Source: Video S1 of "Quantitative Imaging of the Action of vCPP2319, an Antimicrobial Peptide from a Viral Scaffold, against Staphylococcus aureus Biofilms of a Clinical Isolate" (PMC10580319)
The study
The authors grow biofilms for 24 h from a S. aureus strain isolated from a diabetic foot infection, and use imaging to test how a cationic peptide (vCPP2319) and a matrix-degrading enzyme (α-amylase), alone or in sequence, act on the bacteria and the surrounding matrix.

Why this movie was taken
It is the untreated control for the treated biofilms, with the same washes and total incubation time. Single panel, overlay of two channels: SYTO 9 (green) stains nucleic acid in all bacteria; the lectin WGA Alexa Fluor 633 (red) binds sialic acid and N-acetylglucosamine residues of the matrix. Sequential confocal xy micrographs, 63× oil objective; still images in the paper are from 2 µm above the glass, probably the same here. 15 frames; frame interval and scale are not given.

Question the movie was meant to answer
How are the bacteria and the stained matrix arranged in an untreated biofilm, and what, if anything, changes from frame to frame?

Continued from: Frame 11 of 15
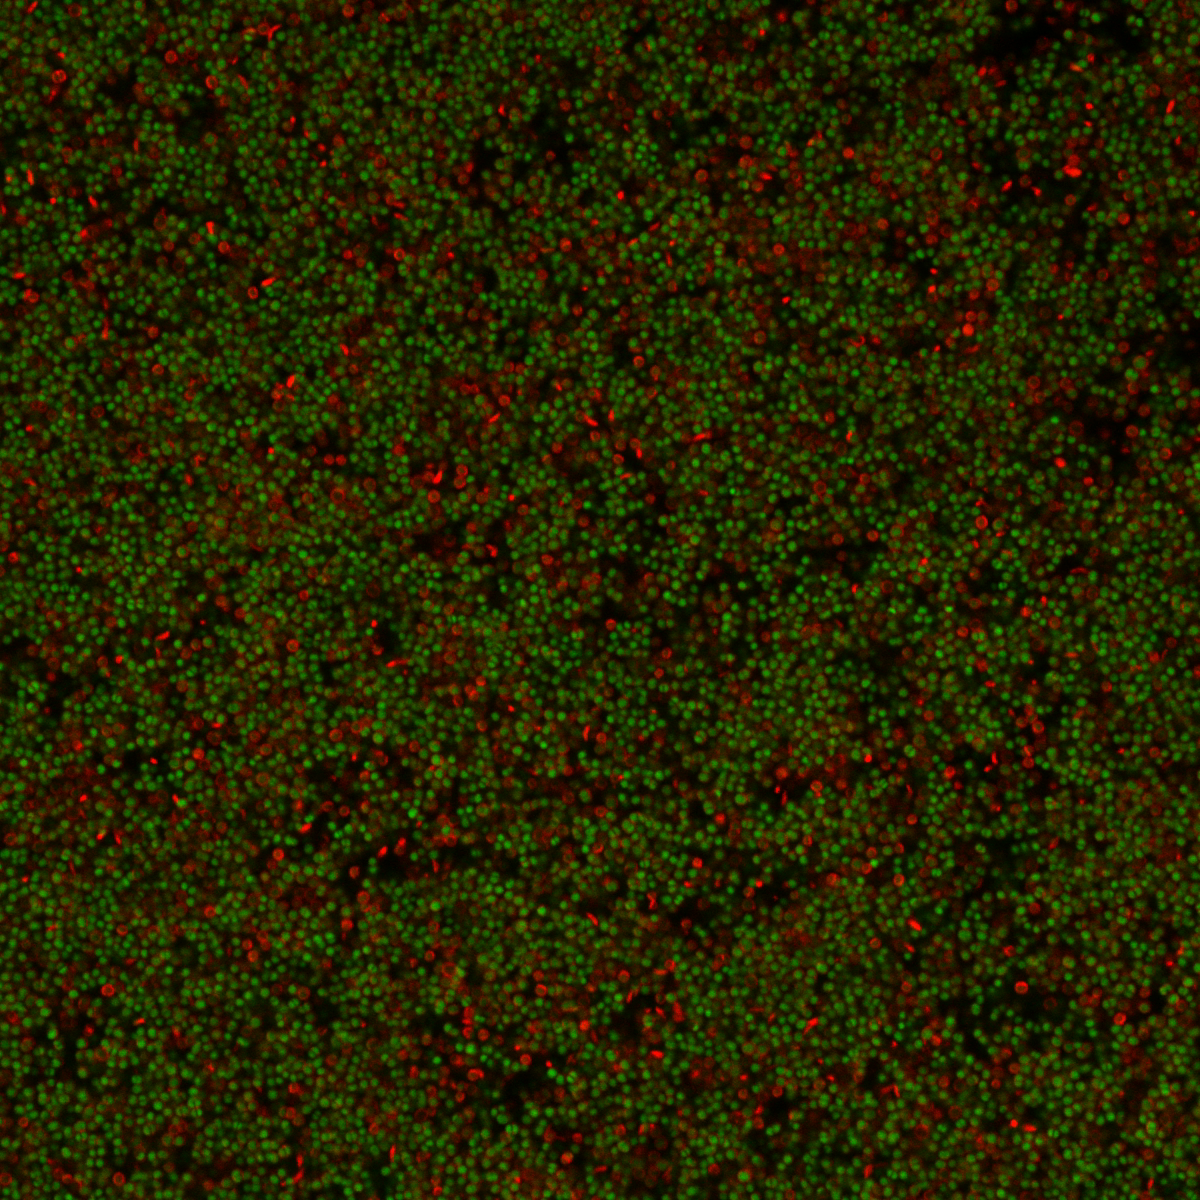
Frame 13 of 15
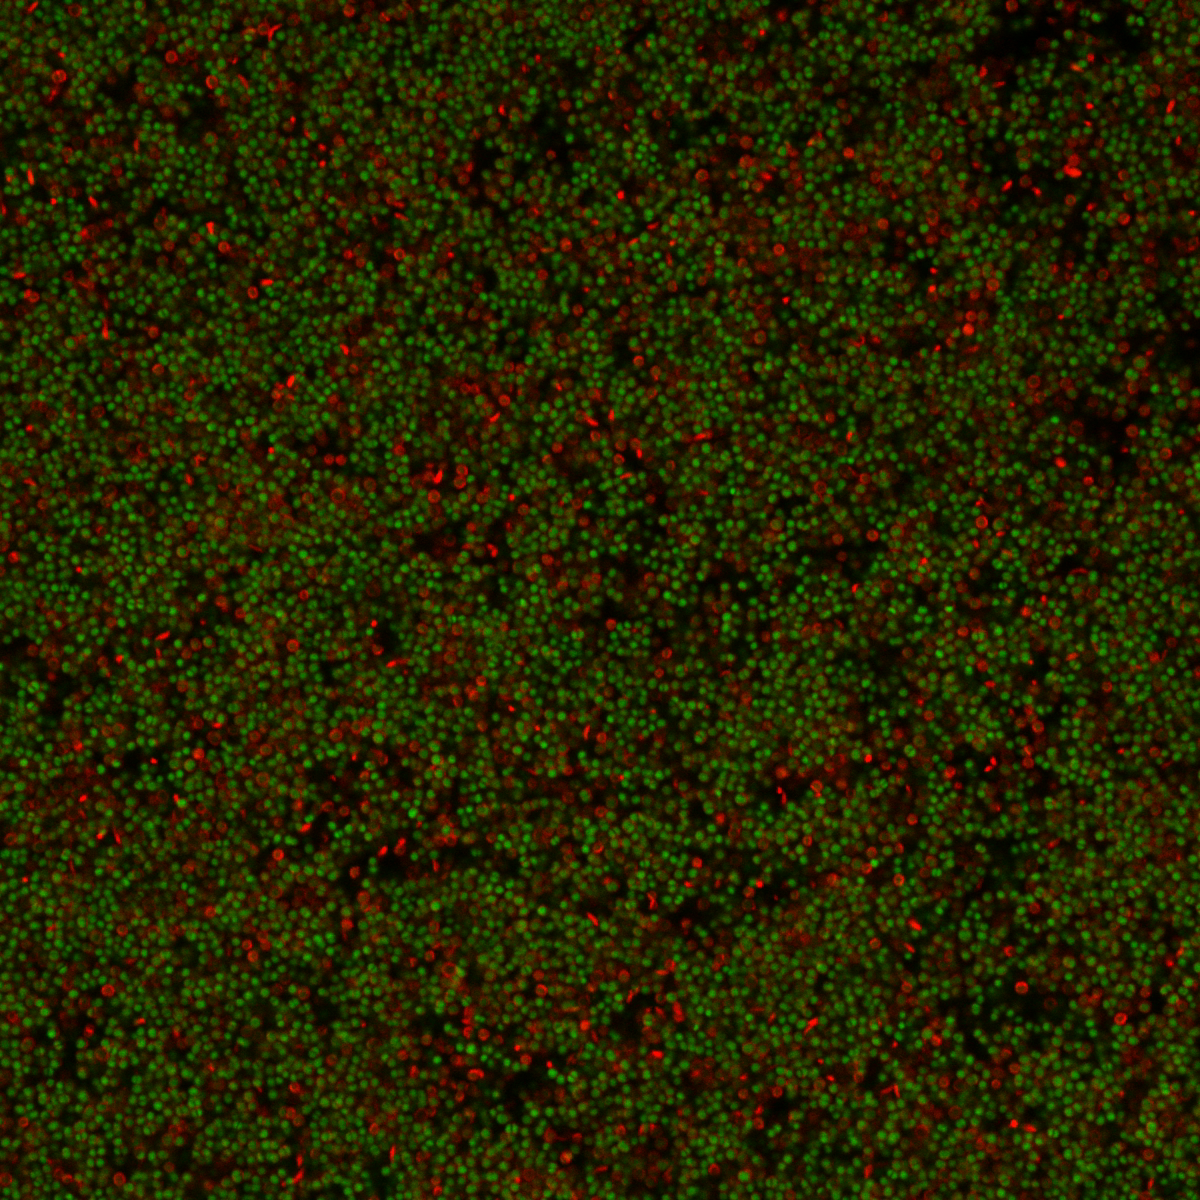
The WGA-labelled fragment beside the cell-free gap looks joined again: the spot and short rod of frame 11 are still close together in frame 12, and by frame 13 they form a bent, nearly continuous piece in the same place. This favours a flexible remnant tilting in and out of the optical section over one that broke, although a thin hinge between two pieces remains possible. The broad rod has swung back from its tilt at frame 11, and the stubby rod stays at its base while its free end changes angle. Loosely anchored wall or matrix pieces facing fluid are thus probably moved by thermal motion.

The loss of SYTO 9 from single cocci goes on, with 33 of about 3,500 now dimmed by over a third. One of the brightest cells kept a steady signal through frame 11, then lost over a third of it in frames 12 and 13, while its neighbours stayed bright. An abrupt start after a long stable period fits one cell's envelope failing, from lysis or light damage, better than steady bleaching. The other cocci keep their neighbours, and the gaps largely keep their borders.

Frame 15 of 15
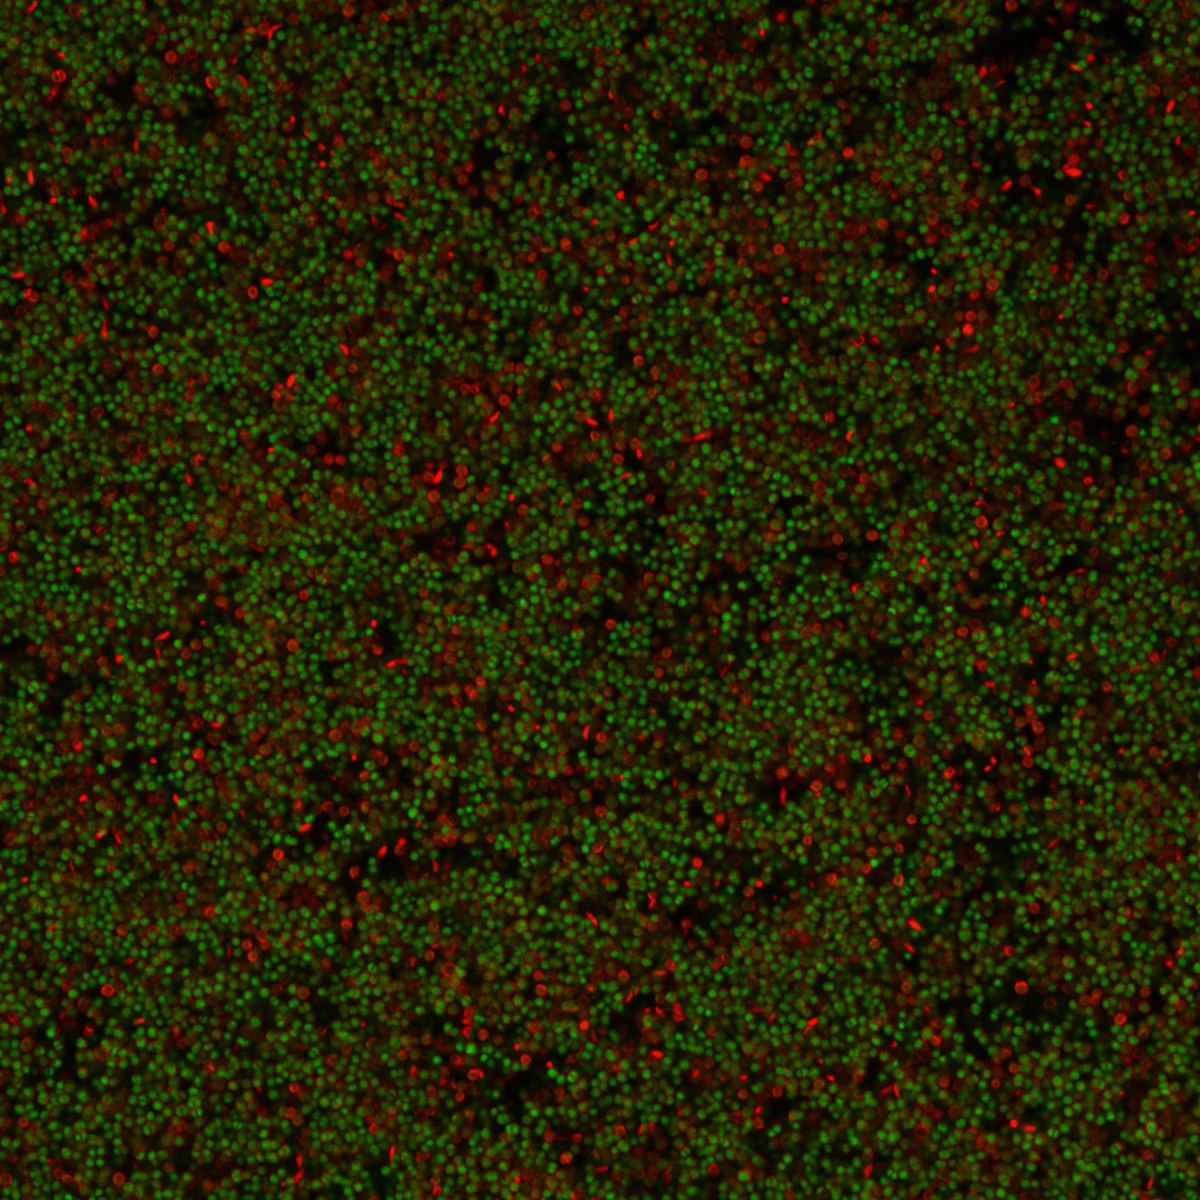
The untreated biofilm ends the movie as a nearly fixed framework in which a small minority of cells has faded. By frame 15, 52 of about 3,500 bright cocci (1.5%) have lost over a third of their SYTO 9 signal, up from 33 at frame 13, and none has recovered. The cell that began to dim at frame 12 is down to about a third of its starting signal. The fading cells are scattered rather than clustered, and almost none brightened to match, so a focus change or cells exchanging between planes is unlikely. Because the typical cell lost only about 1%, bleaching alone does not explain it. The cause may be spontaneous lysis or leakage, or light damage; the movie cannot separate them.

The WGA-labelled fragment beside the gap is short, hooked and continuous in frame 14 and a straight rod of similar length in frame 15, so the break considered at frame 11 is unlikely. Repeated bending without net travel fits a tethered piece flexing passively in fluid. The rest of the cocci keep their neighbours, with no division or detachment seen. Slightly dimmer, softer WGA signal probably reflects bleaching or focus. The movie cannot show whether the cocci are alive, or which polymers hold them together.

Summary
*Staphylococcus aureus* cocci form a dense community held by cell adhesion and, from other work, a matrix of proteins, extracellular DNA and often poly-N-acetylglucosamine. SYTO 9 shows tightly packed cocci broken by small gaps, which may be fluid-filled or hold unstained matrix. WGA marks a faint haze plus bright coccus-sized rings and short rods, probably cell walls and wall fragments as well as matrix.

From frame 1 to frame 15 nearly all cells keep their neighbours and the gaps largely keep their borders; I saw no division or detachment. Two things change. First, scattered cocci lose SYTO 9 one by one, in place, each over several frames: 52 of about 3,500 bright cells (1.5%) are down by over a third at frame 15, against 5 at frame 7, and none recovers. Second, loosely held WGA-labelled pieces beside gaps move. One curved fragment, fixed at its lower end, stretches out by frame 5, pulls in at frame 7, extends by frames 9–10, looks split in frames 11–12 and is continuous again by frames 13–15. A broad rod rocks by 20–30° and a stubby rod pivots. One coccus slips by about a fifth of a cell spacing at frame 9. Slight WGA dimming (about 3%) is probably bleaching or focus. Elapsed time is unknown.

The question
The bacteria form a crowded, nearly continuous layer with scattered gaps. WGA-labelled material is patchy: a faint haze between cells, with bright rings and rods scattered among them, and no continuous sheet. Any frame shows this. The architecture barely changes between frames 1 and 15, but the control is not inert: single cells fade (compare frames 1, 9 and 15) and WGA-labelled fragments flex (frames 5, 7, 9, 11, 13).

The movie answers clearly for arrangement and stability in this plane, but only partly for the matrix, because WGA also binds cell walls and misses DNA and protein. It shows neither viability nor depth, and without a frame interval it gives no rates.

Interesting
First, individual cocci lose SYTO 9 while their neighbours and the WGA signal around them stay. In other work, a subfraction of *S. aureus* lyses in biofilms and releases matrix DNA (PMC11188362), and killed but intact cells still stain (PMC7494787), so the faders may be leaking or lysing. I am confident of the fading, less so of the cause: repeated laser scanning is a strong alternative. Two of the treated-biofilm movies show the same one-way fading in about 4% of bright cells, but unknown frame intervals prevent comparing rates. Varying the light dose, adding a membrane-impermeant DNA dye and using an autolysin (*atl*) mutant would separate these.

Second, many WGA-bright rings hold little SYTO 9: the median signal there is about a quarter of that in cocci. They may be walls of cells lysed earlier and kept in the biofilm; uneven lectin access is an alternative. No fading cell was seen to become a bright ring, so this link is a guess. Longer imaging with a membrane dye would test it.

Third, the moving WGA-labelled pieces lie mostly beside gaps, and bright rings and rods in general sit slightly closer to gaps than cocci do (median about 1.2 against 1.5 cell spacings, more than random draws of cocci gave). Debris may collect there, or local lysis may open gaps. Confidence is moderate for this one field. Following gap formation during growth would test it; fast z-stacks of live and fixed biofilms would show how far the flexing is thermal motion in fluid.

